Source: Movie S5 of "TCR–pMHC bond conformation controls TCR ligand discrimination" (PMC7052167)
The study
The authors use fluorescence and FRET imaging on live primary mouse CD4+ T cells carrying the 5C.C7 T cell receptor (TCR) to study how the receptor tells apart similar peptide-MHC (pMHC) ligands and passes the signal to its intracellular CD3ζ chain.

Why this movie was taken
It accompanies the experiments that follow CD3ζ, the FRET donor, in T cells placed on a glass-supported lipid bilayer carrying pMHC and the accessory proteins ICAM-1 and B7. T cells were retrovirally transduced with CD3ζ tagged at its C-terminus with GFP (green: where CD3ζ is). Single panel, green channel only. These experiments used epifluorescence time-lapse at 37 °C; the mode, the pMHC used and any drug treatment are not stated for this particular movie. The printed clock runs from 0.0 to 8.8 min over 89 frames, so about 6 s per frame. Scale bar 3 µm.

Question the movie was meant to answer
How does the distribution of CD3ζ-GFP in a T cell on the bilayer change over time, if at all?

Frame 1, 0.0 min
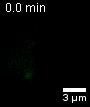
The T cell reads its surroundings through the TCR, whose αβ chains bind pMHC but have almost no signalling tail of their own. They rely on the CD3 subunits, and the CD3ζ homodimer carries six of the complex's ten ITAMs, which Lck phosphorylates to recruit ZAP-70. Here the bilayer replaces the antigen-presenting cell: its pMHC engages the 5C.C7 receptor, ICAM-1 holds the cell through LFA-1, and B7 engages CD28. In other T cells on such bilayers, engaged receptors gather within seconds into microclusters, which actin flow and then dynein carry inward over minutes to a central cluster. Because GFP sits on the cytoplasmic tail of CD3ζ, this movie can show whether the chain follows that course, though not whether it is phosphorylated.

At time zero the cell has very little CD3ζ detectable at the bilayer: one faint patch about 1 µm across, with barely any signal around it and no cell outline or array of clusters. The cell has probably only begun to touch down, perhaps by a small protrusion, with most of its receptor still above the focal plane. Low expression could also look this dim, so whether the patch is an early receptor cluster remains open.

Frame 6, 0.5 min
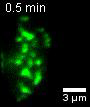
The T cell lands and spreads within half a minute, and its CD3ζ gathers into about a dozen separate clusters where the membrane meets the bilayer. Contact begins at two sites roughly 5 µm apart, one of them the patch seen at time zero, so that patch was an early touchdown and low expression is no longer a good explanation for its dimness. Both sites brighten first; from about 0.3 min new clusters arise between them and then beyond them, until the footprint is about 11 µm long. The dimmer clusters at the margin probably mark freshly attached membrane, pushed out by actin polymerization downstream of TCR and LFA-1.

The clusters probably form as pMHC traps receptors locally, though uneven membrane contact could also leave dark gaps between bright spots. The diffuse haze to one side is probably receptor on the cell body above focus. CD3ζ shows no net gathering at a centre yet: this is the spreading phase.

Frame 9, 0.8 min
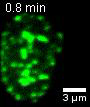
The T cell now spreads sideways while its first CD3ζ clusters begin moving inward. The contact stays about 11 µm long but widens from roughly 5 to at least 8 µm, and a ring of small, dim clusters lines its new margin. Clusters now fill the side that was hazy, which supports the idea that the haze was cell body not yet landed. Actin polymerization is probably pushing the membrane outward, exposing fresh receptor to pMHC.

Behind this edge, a bright cluster near one end travels about 1 µm inward in 18 s, approaches its neighbour and seems to fuse with a smaller cluster. Another, on the flank, also moves in while the large cluster at the opposite end barely shifts, so whole-cell drift is unlikely. The speed, about 0.06 µm/s, fits clusters coupled to retrograde actin flow, as known in other T cells. Inward transport thus overlaps with spreading, though CD3ζ has no single central cluster yet.

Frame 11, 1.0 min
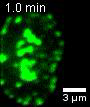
The T cell is now consolidating its CD3ζ: clusters from the flanks converge on the middle of the contact and coalesce there. Within 12 s, about ten inner clusters become three or four larger aggregates along the long axis. At each end of that axis, a flank cluster joins the large aggregate by 0.9 min and is drawn in by roughly 0.5–1 µm, while a small cluster from the opposite lower margin also moves inward about 1 µm. Such opposed paths argue against drift. At up to 0.1 µm/s, they fit actin retrograde flow better than free diffusion of such large assemblies. The aggregate at the lower end keeps moving, its outer edge advancing about 0.6 µm toward the middle; its counterpart at the other end still does not.

The margin still extends roughly 1 µm on one flank and keeps its ring of small clusters, probably newly engaged receptor, with a sparser zone behind it. A bright patch appears within 6 s where the cell is cut off by the image border; it may be a new contact or a cluster arriving from outside the view.

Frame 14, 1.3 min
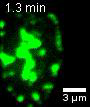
The T cell links its separate CD3ζ aggregates into one central assembly, probably the forerunner of a central cluster, though it is still an irregular chain about 7 µm long. The middle aggregate joins the lower one first, a small cluster then enters the upper one, and within the last 6 s the two halves meet. Saturated signal and limited resolution mean some "fusions" may only be close packing.

Flank clusters keep feeding this assembly. The patch at the cropped border sends an arm inward, whose tip seems to pass to the central aggregate, and its inner edge ends about 1 µm further in. That favours receptor carried in from a contact beyond the view. A cluster near the lower margin moves inward about 0.7 µm at roughly 0.04 µm/s, again consistent with actin flow. Meanwhile the marginal dots become fewer, larger patches or streaks, so clusters also coalesce at the edge. On the flank opposite the cropped border the recorded signal ends along one straight line throughout, so whether spreading has slowed there cannot be judged.

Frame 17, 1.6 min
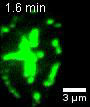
The T cell reels a whole flank's worth of CD3ζ into its centre, but the central assembly is not yet one compact mass. The patch at the cropped border joins the middle of the chain within 6 s, straightens into an arm, and then its outer end pulls about 0.4 µm into view. This strengthens the case for inward transport of receptor. The opposite flank cluster now touches the core too. Meanwhile one upper lobe partly separates from the chain, leaving a narrow junction, so the earlier union of the two halves was at least partly close packing. The assembly still spans about 7 µm, now as a cross.

At the margin, two neighbouring clusters join into a streak over 3 µm long, parallel to the edge, while another streak breaks into dots. Such tangential streaks could reflect clusters gathered along actomyosin arcs, known from other T cells, though actin is unlabelled here. In the last 6 s, clusters near the upper margin move inward 0.5–0.8 µm while the streak's lower end shortens inward, arguing against drift.

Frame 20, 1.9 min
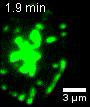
The T cell keeps feeding CD3ζ into its central assembly, and the assembly begins to compact. A cluster from the upper flank beside the cropped border travels about 1.7 µm in 12 s and touches the core by 1.8 min. That is roughly 0.14 µm/s, somewhat faster than earlier clusters. In other mouse CD4 T cells on pMHC and ICAM-1 bilayers, microclusters average about 0.09 µm/s (PMC3421155), so coupling to actin flow remains plausible. A second marginal cluster moves in about 1.4 µm and now touches the upper lobe. The side arm and the core's lower tip each retract by nearly 1 µm, shortening the assembly to about 6 µm, probably under continued inward pull. A cleft still separates the upper lobe.

The tangential streak breaks up and one fragment moves inward, while a longer, gapped streak appears about 0.6 µm further out. This suggests the edge keeps generating clusters behind those it has sent in. Signal on this flank now also extends past the straight line where it had stopped until 1.7 min, so the true edge may lie further out than the dots suggested.

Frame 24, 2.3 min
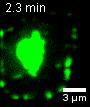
The T cell draws its CD3ζ together into one central mass: by 2.3 min the lobed cross has become a single teardrop, about 6 by 4 µm. The clefts narrow gradually, and the upper one disappears between 2.1 and 2.3 min, although saturation hides any gaps inside. Clusters still feed it. One from the flank away from the cropped border first touches the core as a bud, then is absorbed, and receptor from below joins as a finger. The core also shifts about 0.45 µm toward that flank, so part of the side arm's retraction may be cell movement.

At the margin, the long streak splits into separate clusters that stay at the edge or move outward, leaving a nearly empty zone about 2.5 µm wide. The outermost faint dots on this flank also move out by about 1 µm, so the edge is probably still protruding. In other primary T cells, outward-running actin waves carry a share of microclusters away from the centre (PMC12936205), which could add to this. In other T cells, peripheral clusters sustain most signalling, while central receptors are often sorted for degradation or shedding; GFP alone cannot show either.

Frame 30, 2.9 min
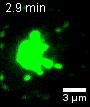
The T cell clears a wave of peripheral CD3ζ clusters into its centre, and each arrival makes the core lobed again. Near the cropped border, a curved streak touches the core at 2.5 min and blends in by 2.8 min. On the opposite flank, the separate clusters line up into one streak, shift along the margin, then swing inward; the leading part joins by 2.8 min after about 2 µm in 18 s (0.11 µm/s), while its tail pinches off and reaches the core behind it at 2.9 min. Tangential motion before inward motion would fit gathering along contractile actomyosin arcs, which sweep TCR microclusters inward in other T cells (PMC5560663).

Two smaller clusters near the lower margin approach at roughly 0.2 µm/s, and one joins. This is faster than before and may add contraction or dynein pulling to actin flow. The number of separate peripheral clusters roughly halves between 2.3 and 2.9 min. On the far flank, faint dots reach about 1 µm beyond the 2.3 min margin by 2.6 min before dimming, so the emptied periphery first reflects clearance rather than retraction of the edge.

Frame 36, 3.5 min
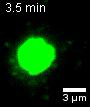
The T cell now gathers nearly all of its bright, bilayer-level CD3ζ into one compact central cluster, about 5 µm across, resembling the central supramolecular cluster (cSMAC) known from other T cells. The trailing tail and the cluster below the core join first, by 3.0 min. Another then closes in from the upper far flank at about 0.14 µm/s, while one from the cropped-border side arrives at roughly 0.2 µm/s. A last bright one joins from that side by 3.5 min. Convergence from opposite flanks again argues against drift; actin flow probably drives it, with contraction or dynein possibly adding pull.

The core also rounds up: its far-flank cleft fills by 3.3 min, then the upper lobe pulls in by about 0.5 µm. Few new bright clusters replace those collected, so peripheral supply has probably slowed. One faint dot beyond the lower side stays put, perhaps uncoupled from the flow or outside this cell. The faint haze around the core could be dispersed receptor or out-of-focus light.

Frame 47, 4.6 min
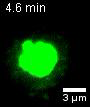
The T cell now mostly maintains its central CD3ζ cluster: at 4.6 min it is still about 5 µm across, as at 3.5 min. Transport has not stopped. On one flank, a cluster 2–3 µm outside the core brightens by 3.7 min, moves about 2 µm inward within 12 s (roughly 0.17 µm/s), pauses beside the core, and by 4.1 min is no longer distinct, either absorbed or dispersed where it stopped. So the inward machinery still works, while fewer new clusters supply it. Saturation hides any further receptor build-up inside.

The core remains deformable. At 3.8 min it briefly points toward the incoming cluster, and a lobe appears on its opposite upper side; that lobe narrows to a point at 4.0 min and is drawn back in, though the corner is lobed again at 4.6 min. An arriving cluster joining there, or uneven actomyosin tension, could cause this.

Below the core, the haze spreads outward and brightens from about 4.3 to 4.5 min, perhaps cell body or membrane extending over the bilayer. A second faint dot appears where it reached, nearer the core than the first. The first dot stays put throughout, favouring material outside the flow or outside the cell.

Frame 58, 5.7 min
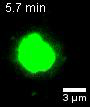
The T cell keeps its central CD3ζ cluster intact, still about 5 µm across, while the whole cluster shifts roughly 0.65 µm, mostly toward the upper side. Its lower edge retreats about 0.5 µm by 5.2 min. The newer of the two faint dots below stays in place, so this is probably movement of the cluster, perhaps with the cell, rather than stage drift. The haze below the cluster also shrinks back by about 5.1 min, which fits cell body or dispersed receptor withdrawing from that side. It leaves the newer dot behind, brighter than before, so this may be a scrap of CD3ζ-bearing membrane stuck to the bilayer; the older dot fades by 5.2–5.3 min.

The cluster stays deformable. The upper corner lobe sharpens, persists until 5.0 min and is absorbed by 5.2 min. By 5.5 min, a spike about 1 µm long projects from a neighbouring site, then broadens and shortens by 5.7 min. No bright cluster is seen approaching it, so local pulling or protrusion is at least as likely as a new arrival. A faint cluster near the upper flank appears around 5.3 min but has not joined, consistent with sparse peripheral supply.

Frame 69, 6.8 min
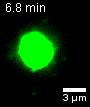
The T cell holds its CD3ζ in one central cluster, still about 5 µm across, while the rim on its upper side keeps changing shape and the cluster shifts a further 0.4 µm or so that way. The broad spike seen at 5.7 min is gone by 5.9 min. A shoulder then forms at the neighbouring corner, sharpens to a point about 0.5 µm long at 6.1 min and widens into a lobe by 6.2 min. The cluster stretches to roughly 5.5 µm by 6.6 min, then rounds up, keeping only a small nub at its lower end.

This give-and-take suggests a deformable, membrane-bound assembly under shifting actomyosin tension rather than a rigid aggregate. A faint spot near that corner disappears by 5.9 min and might have joined, but it looks too dim to build the lobe. No bright cluster arrives, so supply from the periphery has nearly ended. The stationary dot below keeps its place but dims to about 60% of its 5.7 min brightness, through bleaching or a small focus change, while saturation hides any loss or gain of receptor inside the core.

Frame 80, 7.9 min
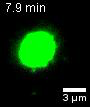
The T cell keeps its CD3ζ in a single central cluster, still about 5 µm across, so the receptor pattern is now essentially stable and only its outline is being remodelled. The corner on the upper far flank sharpens to a point at 7.0 min, blunts by 7.2 min and broadens into a shoulder, tilting the cluster's long axis toward that side by 7.7 min. No bright cluster arrives to explain this, which again favours shifting cortical tension or local protrusion.

The nub at the lower end behaves differently. It stays in place until, by 7.9 min, it is a dim spot almost separated from the core, whose edge there has smoothed and drawn back. This small patch of CD3ζ is probably anchored to the bilayer by a membrane tether or bound pMHC. Shedding of receptor-rich vesicles, known from other T cell synapses, is possible but not shown here. The dot further below is slightly brighter again from about 7.5 min, so bleaching alone does not explain its dimming.

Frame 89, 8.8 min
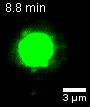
The T cell ends the movie with its CD3ζ still in one central cluster, still about 5 µm across. Its outline keeps yielding locally: the shoulder on the upper far flank draws back about 0.5 µm by 8.4 min, leaving the lower corner as a small lobe that stays put, perhaps held by bound pMHC or adhesion. On the opposite upper side, a cleft opens by 8.5 min, deepens to about 0.5 µm at 8.6 min and is closed at 8.8 min. Shifting actomyosin tension could do this. At 8.7 min a patch of CD3ζ about 1 µm across appears within 6 s just outside the core near this site, then dims to about half by 8.8 min. No cluster is seen travelling to it, so a brief local membrane contact is more likely than a new arrival.

The lower nub stays in place without detaching, so shedding gains no support. Fainter signal spreads beyond the core on the far flank from about 8.4 min. It could be dispersed receptor on newly attached membrane, though a small focus change would look similar.

Overall, CD3ζ moves from scattered contacts to one cluster by about 3.5 min, then is maintained; receptor turnover and signalling remain unseen.

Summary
The T cell reads pMHC on the bilayer through its TCR, and CD3ζ carries most of the complex's signalling motifs, so CD3ζ-GFP reports where this receptor machinery goes. At 0.0 min only a faint touchdown patch is detectable. By 0.5 min the cell has spread and formed about a dozen CD3ζ clusters, probably where pMHC traps receptors. From about 0.8 min clusters move inward from opposite flanks while the margin still forms new ones, and by 1.3 min they make an irregular central chain. Successive waves of clusters, mostly travelling at roughly 0.04–0.2 µm/s, join it, giving a teardrop at 2.3 min and one compact cluster about 5 µm across by 3.5 min. Actin retrograde flow probably drives this, perhaps with myosin contraction or dynein, but none is labelled. Arrivals then become rare, with the last clear one reaching the core's edge at about 3.9 min. Until 8.8 min the cell maintains the cluster at about 5 µm while its outline flexes. Between 4.6 and 6.6 min the cluster shifts about 1 µm, past a faint dot that stays put from 4.7 min.

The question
CD3ζ-GFP changes distribution strongly, from scattered clusters to a single central one resembling a cSMAC. The movie answers this clearly for this cell. The 0.5 min frame shows the scattered clusters, 1.3 min the chain surrounded by peripheral clusters, 2.3 min a central mass with clusters still at the margin, and 5.7 and 8.8 min the persistent single cluster. Convergence from opposite flanks rules out simple drift. The answer is only partial for amounts: saturation hides receptor gain, loss and structure inside the core, and dim clusters may go undetected. The movie cannot show whether pMHC is required, whether CD3ζ is phosphorylated, or how other cells behave.

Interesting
First, marginal clusters line up into streaks parallel to the edge, and one swings inward at about 2.5–2.9 min. They may gather along contractile actomyosin arcs, which sweep TCR microclusters inward in other T cells (PMC5560663). I am moderately sure of the motion, less of the cause. Co-imaging F-actin and myosin IIA, with and without myosin inhibition, would test it.

Second, some clusters move at about 0.2 µm/s between 2.5 and 3.5 min, against 0.04–0.1 µm/s in the first 1.3 min and 0.14 µm/s near 1.8 min. Other mouse CD4 T cells average about 0.09 µm/s on pMHC bilayers, and myosin IIA knockdown slows this only slightly (PMC3421155), so myosin alone is not an obvious cause. Contraction or dynein may add pull, but so few tracks make this tentative. Tracking many cells at faster frame rates, with actin, myosin or dynein inhibited separately, would test it.

Third, separate peripheral clusters fall from about 16 at 2.3 min to almost none by 3.5 min, while the core persists. Receptor supply may run down, or the contact may shrink; other T cells spread for about 3 min and then contract, and the distinct contraction is lost on myosin IIA knockdown (PMC3421155). The loss of bright clusters is clear, the cause open. Interference reflection would show the contact area, and photoactivatable CD3ζ with unsaturated TIRF imaging would show whether new receptor still arrives.

